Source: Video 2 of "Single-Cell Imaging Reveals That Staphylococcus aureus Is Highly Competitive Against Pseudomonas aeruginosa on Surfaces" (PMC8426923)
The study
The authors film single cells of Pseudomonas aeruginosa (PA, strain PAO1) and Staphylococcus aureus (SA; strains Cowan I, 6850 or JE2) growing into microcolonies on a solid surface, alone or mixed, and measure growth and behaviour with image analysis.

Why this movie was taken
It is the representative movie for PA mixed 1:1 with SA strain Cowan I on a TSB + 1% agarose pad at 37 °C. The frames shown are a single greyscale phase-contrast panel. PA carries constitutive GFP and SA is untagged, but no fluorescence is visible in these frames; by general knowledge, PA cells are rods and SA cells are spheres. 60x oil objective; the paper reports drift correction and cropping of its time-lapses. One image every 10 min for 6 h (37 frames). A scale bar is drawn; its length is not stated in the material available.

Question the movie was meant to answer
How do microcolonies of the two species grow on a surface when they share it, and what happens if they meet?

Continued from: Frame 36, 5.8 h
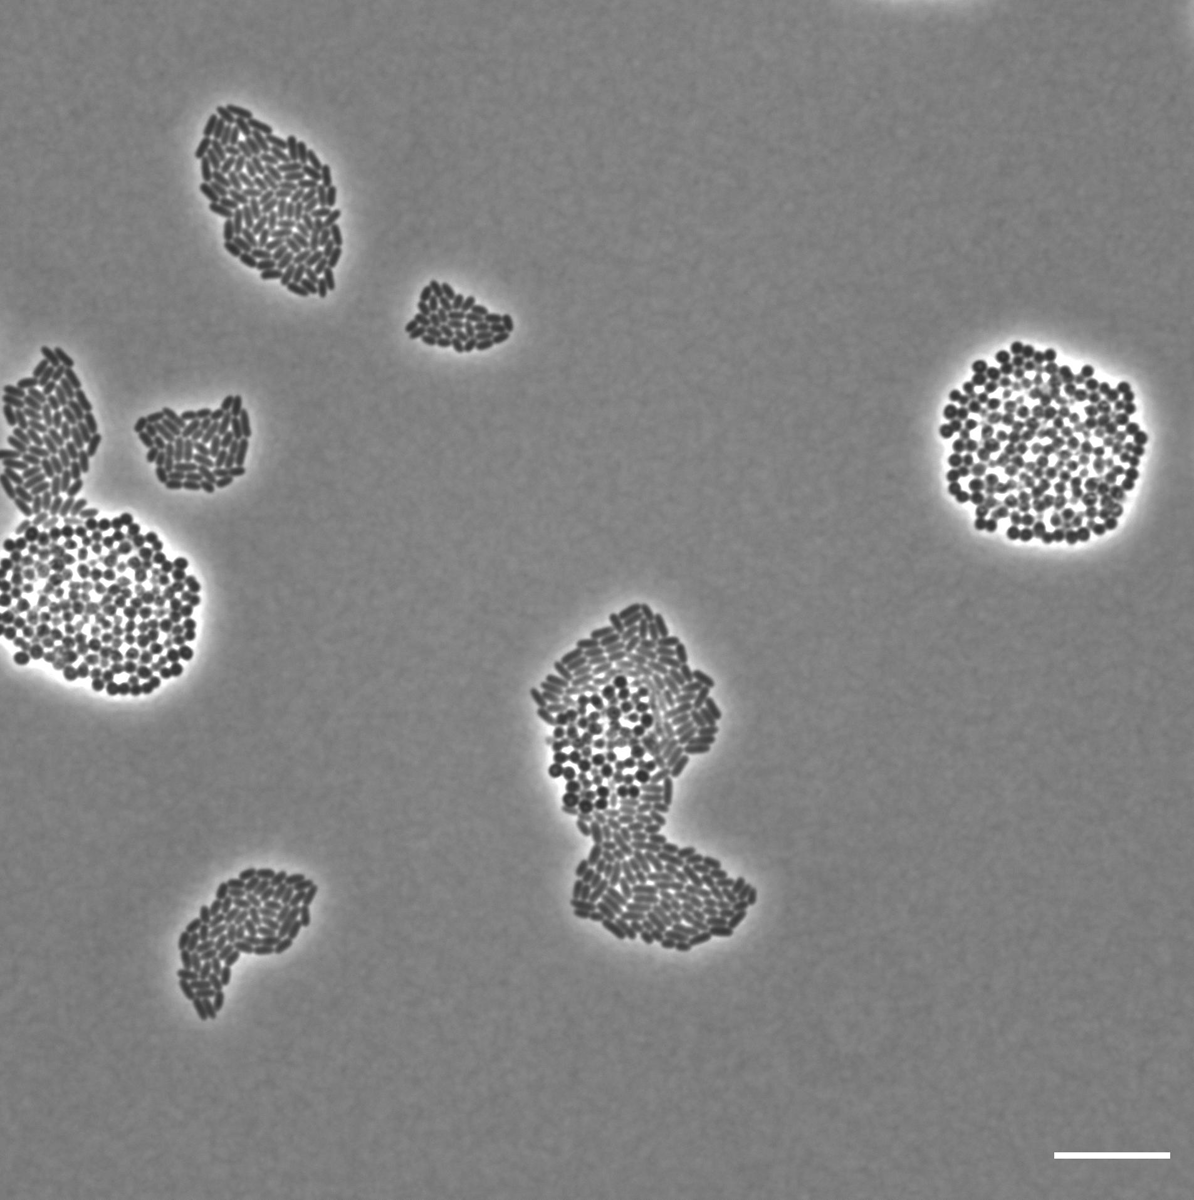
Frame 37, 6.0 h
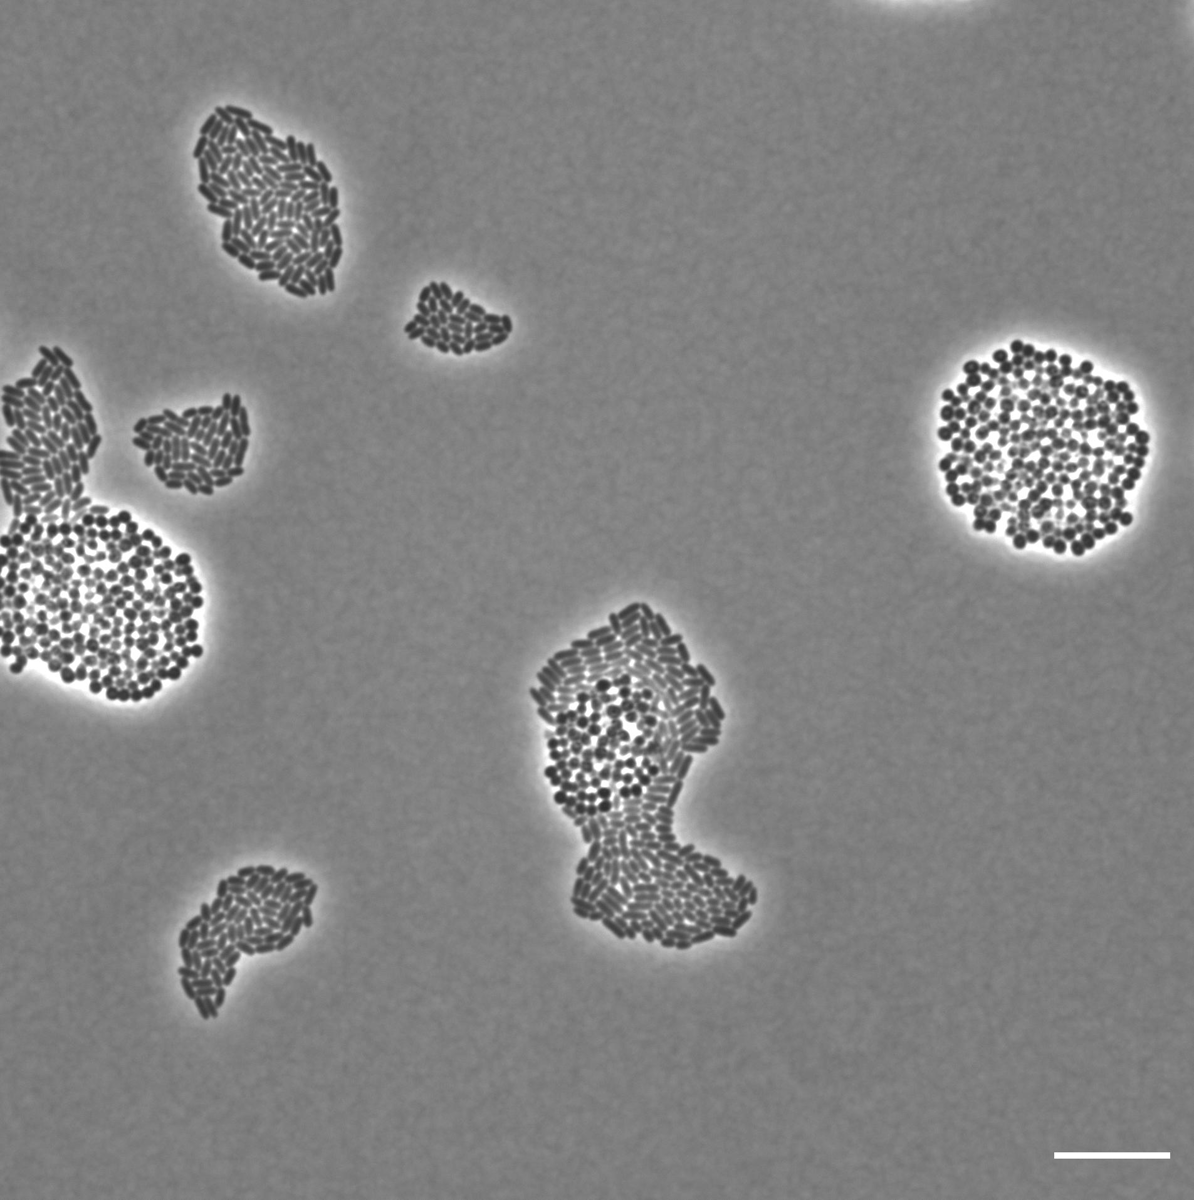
*Pseudomonas aeruginosa* ends the movie repacking and growing only slowly, while *Staphylococcus aureus* still grows faster. In these last ten minutes the isolated cluster's lower border advances by up to about a coccus diameter, and the left cluster creeps outward on its free side. Separate rod rafts keep nearly the same outlines, gaining only a few per cent in area.

In the mixed colony, rods fill the notch beside the cocci and line up along the neck, giving it a smoother, slightly wider flank. With so little growth in ten minutes, this is probably cells being drawn or crawling into the crevice. The left link holds but does not spread further around its cocci, which weakens any idea of sustained pursuit.

The surrounded cocci shift and spread slightly without spreading lysis, and their outer side remains open. They now number about seventy, roughly three times as many as at 4.0 h, and the isolated cluster has multiplied about as much. Over six hours, then, meeting *P. aeruginosa* crowds *S. aureus* but neither lastingly slows nor evidently kills it. Later toxin effects, and whether crawling is directed, remain untested here.

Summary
*Pseudomonas aeruginosa* rods and *Staphylococcus aureus* cocci share a surface but build different colonies. Cocci divide and stay in compact clusters, while rods elongate, divide, then hinge side by side into aligned rafts. Founders left lag unevenly by 0.8 h and grew fast by 1.7–2.5 h. Contact came at 2.5 h, when one rod shifted against the central cocci, probably by type IV pili. By 3.0 h growth and rearrangement had merged the nearby rods into one mixed colony.

Between about 3.2 and 3.5 h all rod rafts braked together, from doubling roughly every 30 min to doubling in about two to three hours or more, then kept growing slowly as they divided into shorter cells; separate rafts gained about 45–65% in area from 4.0 to 6.0 h. Cocci also slowed, but less: the isolated cluster's area grew about 2.5- to 3-fold in the same time. Oxygen limitation would fit, because *S. aureus* can ferment, but oxygen was not measured. At 5.2–5.5 h rods abruptly bridged gaps to a neighbouring raft and to the left coccus cluster, then thickened those links. Crawling or fluid-driven gathering beneath lifted agarose could explain this.

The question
Partly answered. Growth is clear: rods double fast and then brake at about 3.3 h, while cocci slow less and outgrow them (3.3, 4.0, 5.0 and 6.0 h frames). On meeting, rods flank the cocci and pack around much of their edge, without fully enclosing them or visibly destroying the cluster (2.5–6.0 h). The contacted cluster seemed to lag at 4.5 h but had caught up by 5.0 h; from 4.0 to 6.0 h it rose about threefold, from about 20 to about 70 cells, and the isolated one multiplied about as much, so lasting inhibition is not supported. Its smaller final size partly reflects its later, single-cell start. One faint body at its open edge from 4.7 h might be a lysed cell, or only an unfocused one. With one early-contacted cluster, no *S. aureus*-only control and six hours, the movie cannot establish attraction or exclude slower toxin effects.

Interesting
First, small and large rod rafts brake within the same 20 min, near cocci or far away, and rods filmed alone brake just as sharply. The cocci slow at the same time. This points to a cue shared across the pad, such as falling oxygen, rather than crowding within each raft or the other species. The slowdown is clear; its cause is uncertain. An oxygen sensor, gas-permeable chambers or added nitrate, which permits anaerobic respiration, would test it.

Second, bridges appear within 10–20 min, faster than the slow growth allows. Both lie beside cocci, but two rafts of *P. aeruginosa* filmed alone join by a similar neck, so cocci are not required. Pili could drive this, or colonies could lift the agarose and open fluid channels once a gap narrows. I am fairly sure growth alone is insufficient, but not which mechanism acts. A *pilA* mutant and inert beads would separate them.

Third, one single coccus stayed undivided and ring-like for almost five hours, was reached by rods near 3.8 h, and then probably divided at 5.0 h. It was apparently a very late starter rather than a dead cell, and contact did not stop it. Following many *S. aureus*-only founders would show how often such long lags occur.

